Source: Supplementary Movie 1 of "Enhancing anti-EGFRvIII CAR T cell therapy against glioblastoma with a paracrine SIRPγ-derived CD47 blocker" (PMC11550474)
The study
The authors engineer human CAR T cells directed at EGFRvIII, a tumour-specific receptor variant, with or without secretion of SGRP, a protein that binds CD47. They test these cells against human glioblastoma cells in culture and in mice.

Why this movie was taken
It belongs to a set of eight co-culture time-lapses pairing two glioblastoma lines with four CAR T cell types. Here the target is U251vIII, a human glioblastoma line made to express EGFRvIII, grown as an adherent layer for 24 h before T cells were added. The T cells carry a CAR against CD19 and do not secrete SGRP; the study uses them as the nonspecific control. Green is nuclear-restricted EGFP in the tumour cells, used as a viability reporter; red is mCherry in the CAR T cells; grey is brightfield. Single panel, Incucyte, 10X objective, one image every 4 h for 72 h. No clock or scale bar is visible; the effector-to-target ratio of this movie is not stated.

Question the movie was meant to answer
How do the number and appearance of the green tumour cells and the red T cells change over time in this co-culture?

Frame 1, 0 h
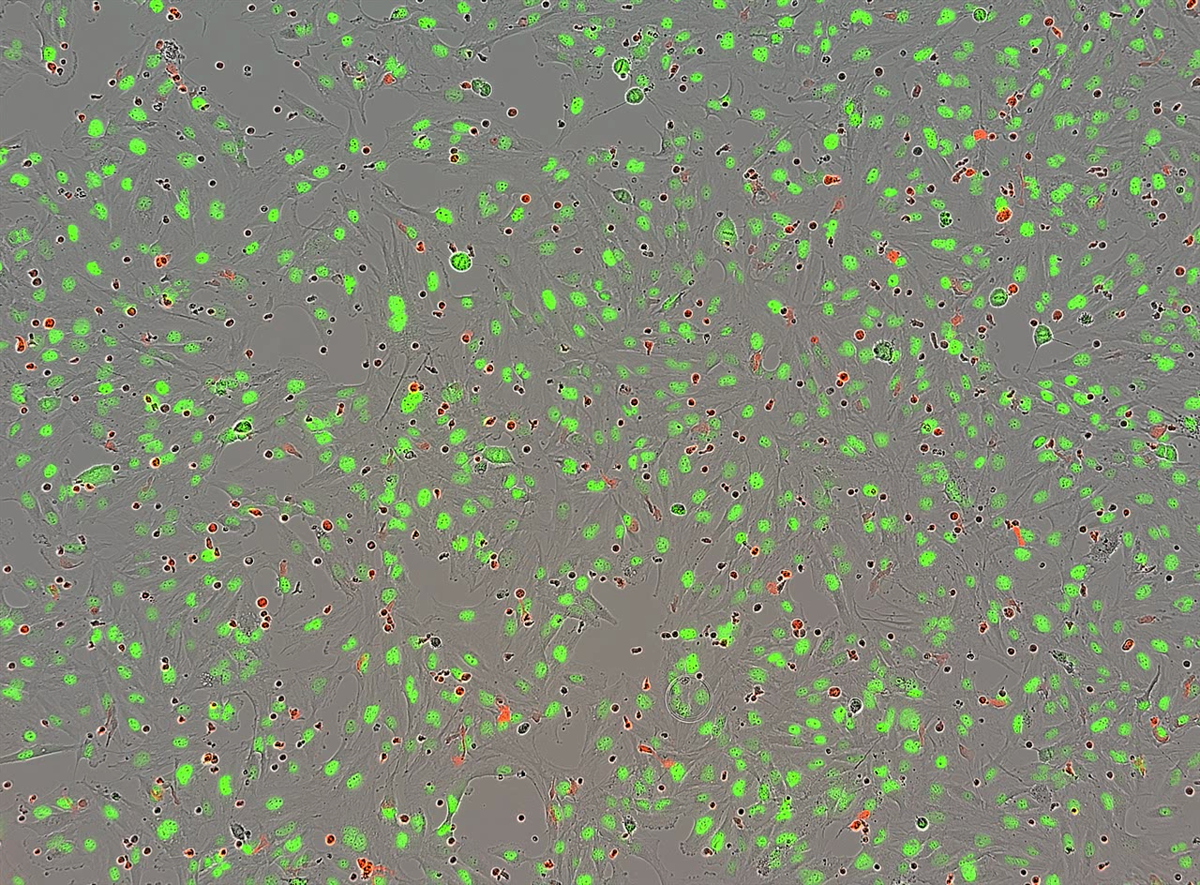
U251vIII glioblastoma cells form an adherent layer here, and human T cells whose CAR recognises CD19 have been settled onto it. CAR killing normally starts when the receptor binds its antigen: the T cell stops crawling, forms a synapse, releases perforin and granzymes, secretes cytokines, then enlarges and divides in clusters. CD19 is a B-cell protein that glioma cells are not expected to carry, so this pairing tests what the tumour does when T cells are present but their CAR has no target. Some killing could still come from the T cells' own receptors if they recognise the tumour's foreign HLA.

At the start most of the tumour looks healthy. Most cells are spread and elongated, with fibrous cytoplasm, and they hold EGFP inside intact oval nuclei with dark spots that are probably nucleoli. The layer is nearly confluent but has cell-free gaps, leaving room to grow. A few tumour cells are rounded, either dividing or dying; some with a dark central bar are probably in metaphase. Others are already granular and EGFP-poor, and one is blebbed, so some probable deaths are present in the first image and give a background against which later losses must be judged.

The T cells are small and scattered, mostly single or in twos and threes, without large activation clusters. Only some show clear mCherry, so the others probably express little or no CAR construct. A few mCherry-positive cells are elongated against tumour cells, which suggests crawling, and contact alone does not show recognition.

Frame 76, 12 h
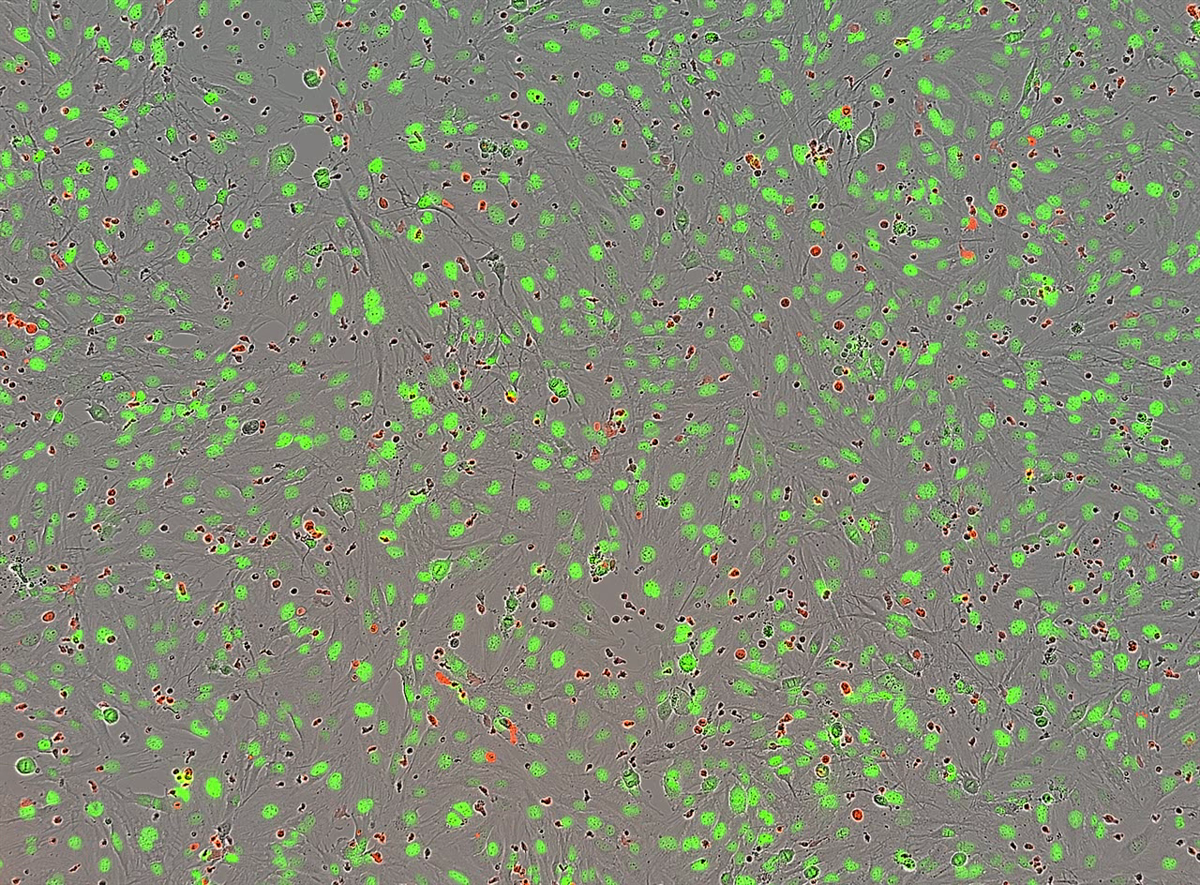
The glioblastoma layer is still expanding, with no widespread killing. Tumour cells extend into the cell-free gaps, which shrink steadily and are mostly closed by 12 h, probably through spreading and migration with some division. Nuclei across the layer keep their EGFP, so most cells remain viable. Several rounded cells have EGFP throughout the cell body and a dark bar across the middle. This fits mitosis: once the nuclear envelope breaks down, nuclear EGFP disperses, and aligned chromosomes could exclude it. One dim, rounded cell instead persists from 4 to 12 h, long for a normal division, and is probably dying or arrested.

Many T cells change from round to elongated or irregular by 4 h, as expected when settled cells attach and start crawling. They stay small, in scattered little groups, with no obvious mCherry-positive expansion. A few tumour cells retract into thin, branched processes by 8–12 h, which may be early stress or low-level CAR-independent attack; T cells lie nearby, but proximity does not show they caused it.

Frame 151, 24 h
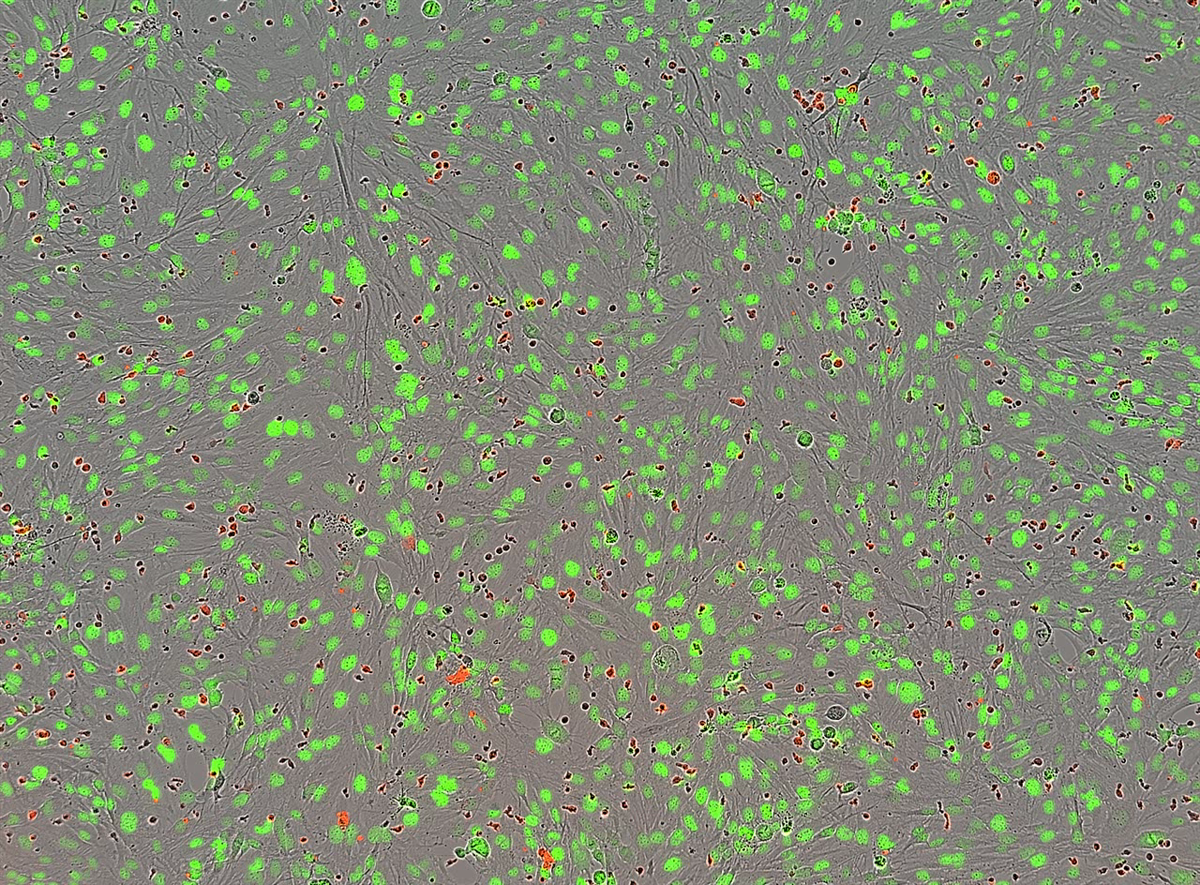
The glioblastoma layer has grown substantially and still withstands the T cells. EGFP-positive nuclei are now about 40% more numerous than at 0 h, roughly 1,000 against 720–750 in view. Migration alone would not readily account for such a rise across the field, so division is outpacing death. The remaining gaps were mostly covered by 20 h, and the cells now lie in aligned, overlapping streams with only small openings left. Rounded cells with a dark central bar keep appearing at different sites, as expected for a dividing layer.

Death stays isolated. The dim rounded cell present at 12 h never respreads and is smaller by 24 h, which favours dying over mitosis. Elsewhere, a compact patch of granules without EGFP is probably a tumour cell that has broken up. The branched, retracted cells have not spread into a wider lesion, which argues against escalating attack.

T cells keep changing shape and position but remain small and about as numerous as at 4 h, with only modest mCherry-positive groups. The mCherry-positive area is about a quarter below its 4 h level. That fits a CAR without its antigen; occasional CAR-independent killing remains possible, as does ordinary culture death.

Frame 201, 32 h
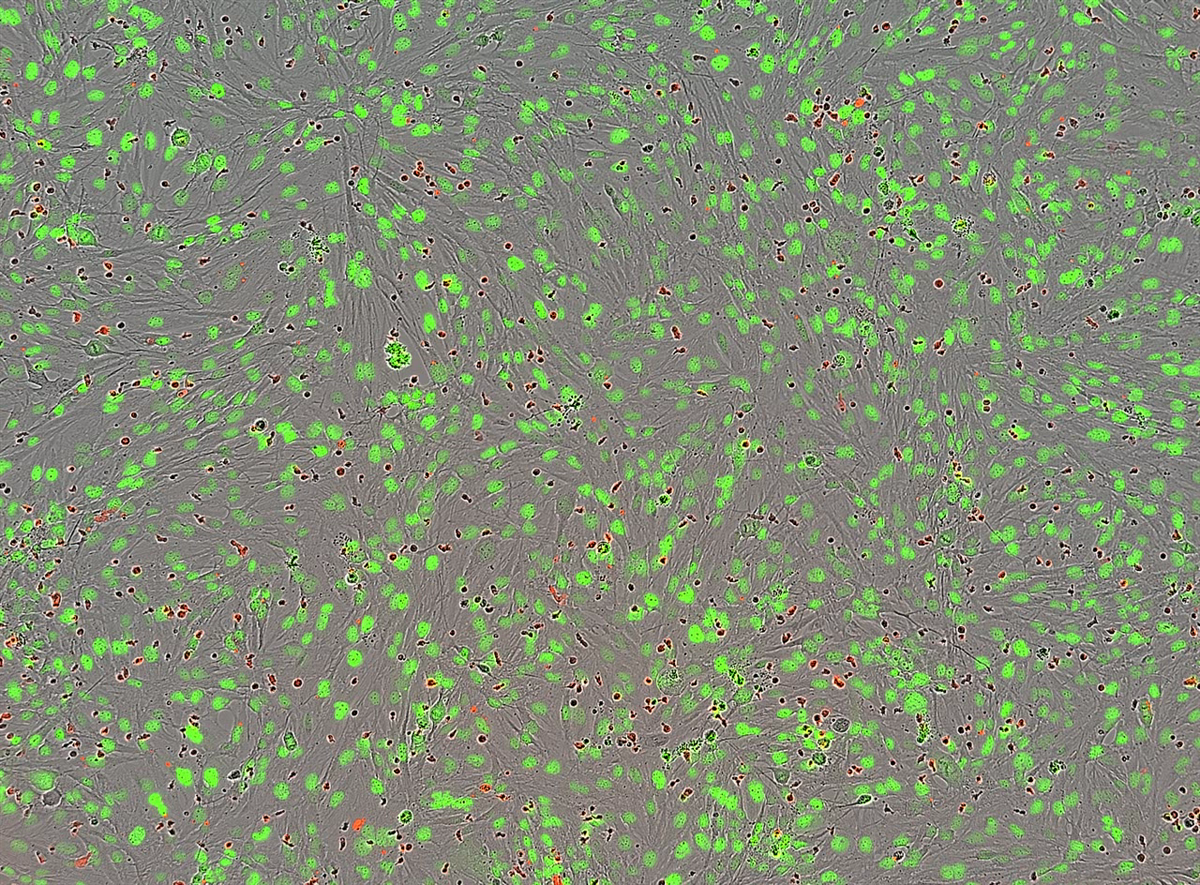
The glioblastoma layer has stopped gaining nuclei and is now turning over cell by cell. EGFP-positive nuclei stay near 1,000 from 24 to 32 h, so the fast growth of the first day has ended as free space ran out, consistent with crowding slowing net growth. New rounded cells with a dark central bar at 28 and 32 h show that mitosis probably continues.

One giant cell with a bright, lobed nucleus was still spread at 28 h; by 32 h it has rounded up and is covered in EGFP-containing blebs, opening a small gap beside it. Early apoptosis would look like this, but so would the violent blebbing of a giant cell in a difficult mitosis. Strong EGFP cannot decide between them, because the reporter can outlast the first steps of death. Another tumour cell became a granular patch by 28 h, still holding some EGFP, and the patch remains at 32 h, so debris lingers and older deaths accumulate in view.

T cells move between frames but stay small and dispersed, without growing clusters. Their mCherry-positive area has dropped by more than a third since 24 h although T-cell number has barely changed, so the remaining cells carry less visible reporter. One or two T cells touch the blebbing cell, but none mass around it, so its state cannot be assigned to attack.

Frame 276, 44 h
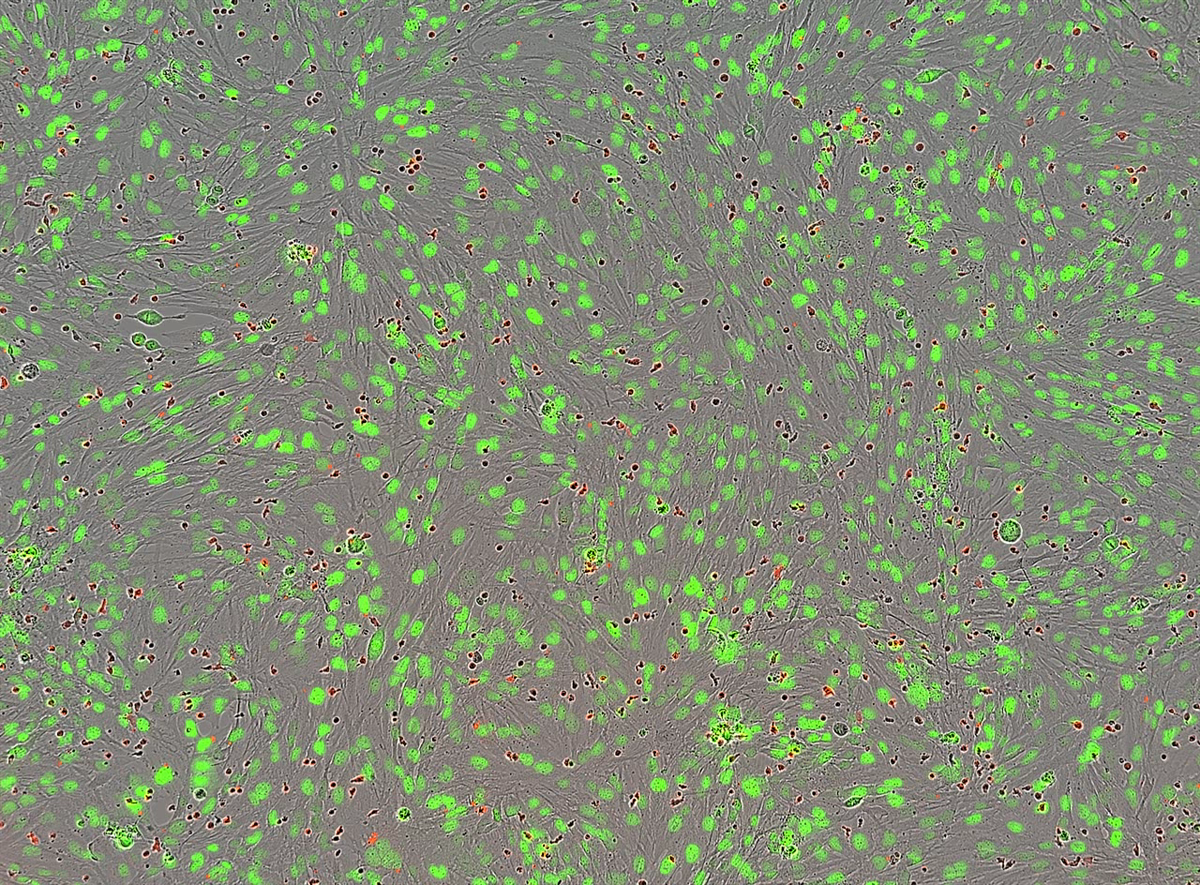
Some giant glioblastoma cells are rounding up and then recovering, while others die, so a rounded or blebbed cell is not by itself a lost cell. By 36 h the blebbing cell's site again holds a large, lobed EGFP nucleus and the gap beside it has nearly closed. The same cell has probably respread, although a 4 h gap leaves replacement by a neighbour possible. That favours a failed division over apoptosis; in other tumour lines, divisions that fail at cytokinesis leave live multinucleated cells (PMC2669054). Near the lower left, another large cell rounds at 40 h and breaks into granules by 44 h, which resembles apoptosis. A rounded, EGFP-poor cell at the left edge persists from 36 to 44 h and is probably dying. A giant EGFP-filled cell on the right stays rounded from 40 to 44 h, its fate still open.

Nuclear number stays level, and the layer is closed except at one place. There, by 44 h, a cell with a dark bar and two small rounded cells, probably new daughters, border a fresh gap about four nuclei long.

T cells keep moving without growing clusters, and their mCherry-positive area falls by about another third from 32 to 44 h. Several T cells touch rounded tumour cells at 44 h. One of those tumour cells shows a dark bar, so contact can coincide with division, and rare CAR-independent attack is only one possibility. The granular remains from 28 h now signal in both channels, so dead material can add to apparent EGFP and mCherry.

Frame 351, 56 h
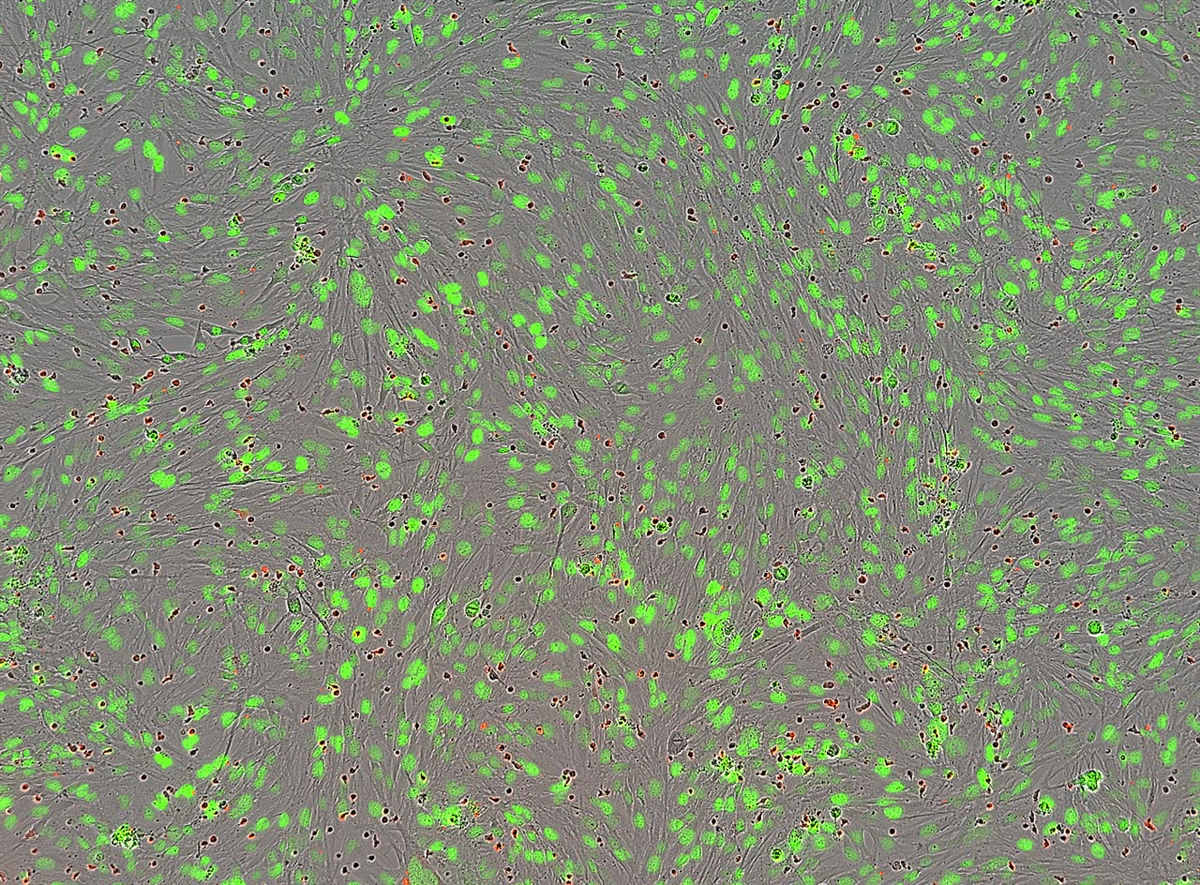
Rounded giant glioblastoma cells continue to recover, so the layer keeps its EGFP-positive nuclei and the T cells have no growing cytotoxic effect at 56 h. The giant cell that was rounded at 44 h is replaced at 48 h by a flat cell with a very large, faint, speckled nucleus and no debris, most simply the same cell respread without dividing. A rounded cell surrounded by T cells at 44 h was blebbed at 48 h; by 52 h a spread cell with several lobed nuclei lies there, still beside the same small mCherry-positive spot. Attack by T cells would not be expected to end this way, so failed division is the better guess. A lower-left cell rounded at 52 h with dark bars gives way by 56 h to a cluster of EGFP nuclei, so it left mitosis, whether or not it split in two.

The gap that opened by 44 h is bordered from 48 h by several small, retracted cells with thin processes. They keep EGFP, and the gap shrinks by 56 h as cells extend across it, so this is slow repair rather than a spreading lesion.

Death remains local. The EGFP-poor cell at the left edge never respreads, the lower-left cell that fragmented is a granular, EGFP-containing cluster, and another rounded cell contacted by T cells stays compact and dark-speckled from 36 to 56 h. A giant cell at lower right, spread at 52 h, is newly blebbed at 56 h; its fate is open.

T cells stay small and dispersed, and many look rounder. Their mCherry-positive area has nearly halved since 44 h while their number has barely changed, which points to weaker reporter rather than wholesale T-cell loss.

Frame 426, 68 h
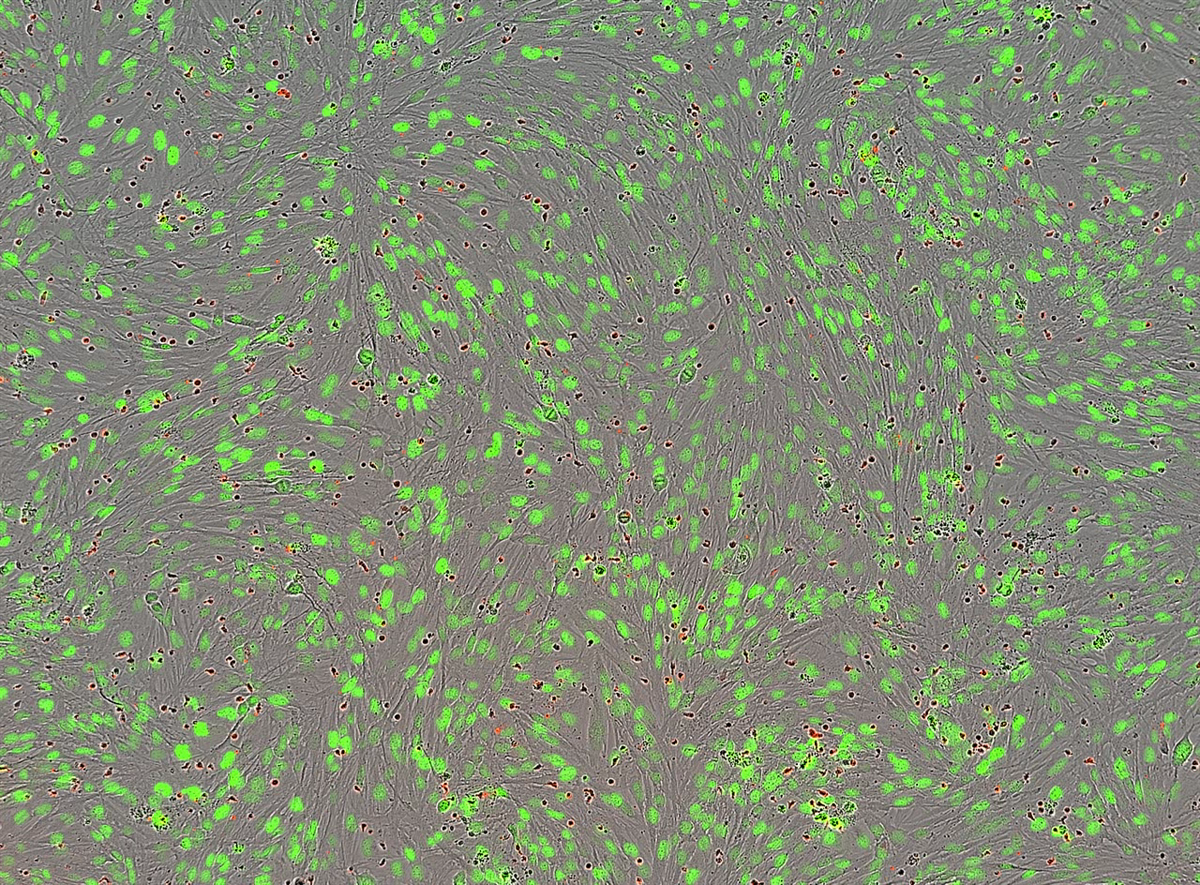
The glioblastoma layer is still dividing at 68 h while dead cells accumulate within it, so turnover continues without loss of the sheet. At least four rounded cells near the middle show the dark central bar of mitosis at 68 h. The barred cells seen there at 56 h are no longer in metaphase at their sites by 60 h, as expected for divisions completed within hours. The gap present at 56 h has almost closed by 60 h, and the small retracted cells around it are drawn out along the neighbouring stream, still with EGFP. Nuclear number is level, so divisions now roughly balance losses.

The blebbed giant cell at lower right has not died: from 60 h a large, lobed EGFP nucleus lies spread at its site and is still there at 68 h. This fits the earlier pattern of giant cells that round, bleb and respread, probably after failed division. In contrast, at least three compact, dark-speckled cells near the middle keep EGFP but never respread from 56 to 68 h, too long for normal mitosis. They are probably dying or dead, showing the reporter lagging behind death.

Granular patches are more numerous by 68 h, especially toward the lower right. T cells remain small and mostly scattered, and their mCherry is fainter still. Some lie among the granular tumour cells, where limited CAR-independent killing is possible, but crowding or nutrient depletion could also contribute. No antigen-driven expansion is apparent.

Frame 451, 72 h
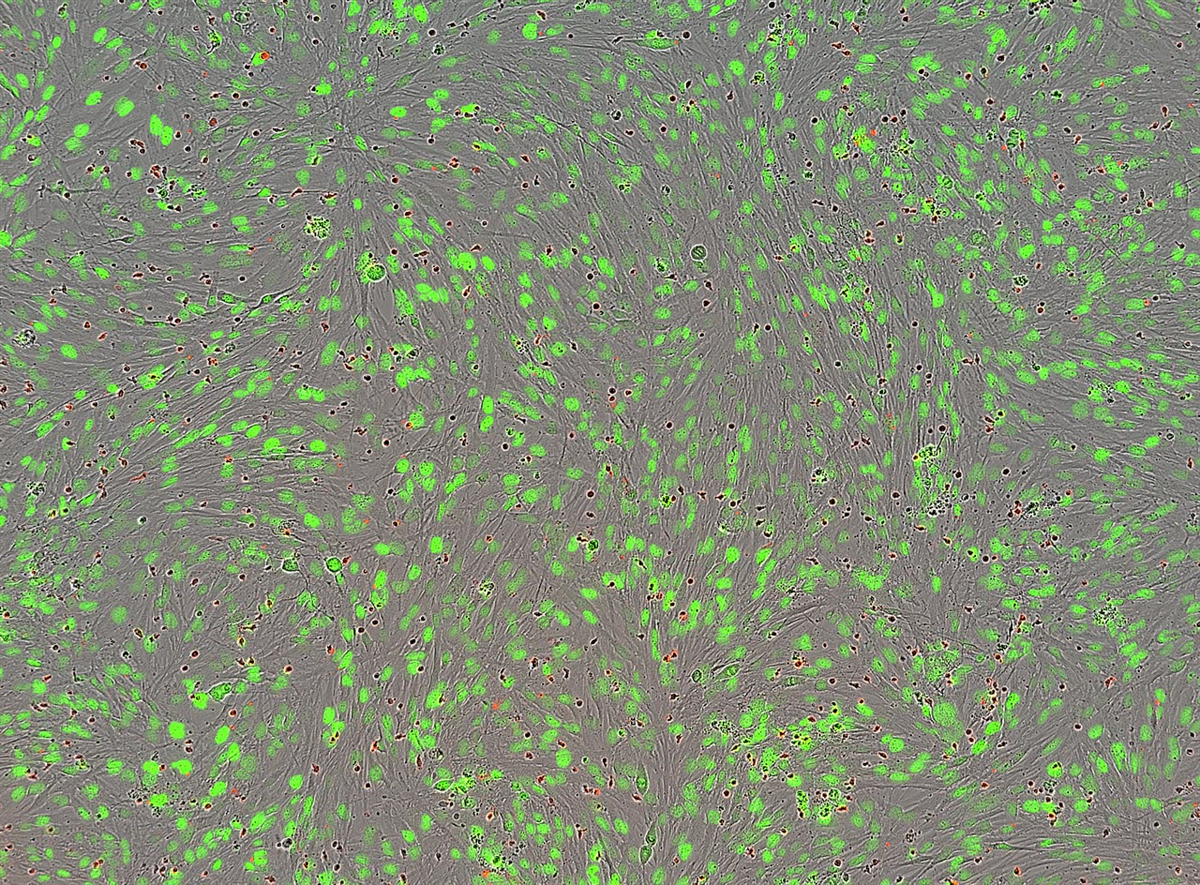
The glioblastoma layer ends the 72 h co-culture closed and mostly alive, still dividing and losing single cells. EGFP-positive nuclei number about as many as at 24 h and about 40% more than at 0 h. The barred cells near the middle at 68 h are no longer rounded at 72 h and leave no matching debris, so most probably finished mitosis within 4 h, as expected for healthy division. A new rounded cell with dark bars nearby shows that mitosis is still being entered. Other tumour cells have newly rounded: one large cell in the upper left, in a place held by giant nuclei at 68 h, and one left of centre, now filled with EGFP. With no later frame, normal mitosis, failed division and early death cannot be separated. Beside the latter, a contracted cell with a thin process stays rounded, favouring stress or death.

Granular remains persist, especially at lower right, some still EGFP-positive. T cells have moved but remain small and dispersed; they are slightly fewer than in the first hours after settling, and their mCherry-positive area is about one seventh of its 4 h peak. Over 72 h, this fits a CAR lacking its antigen: no spreading, CAR-driven killing and no expansion. Rare CAR-independent killing cannot be excluded, nor can the sparse deaths be assigned to T cells rather than to crowding.

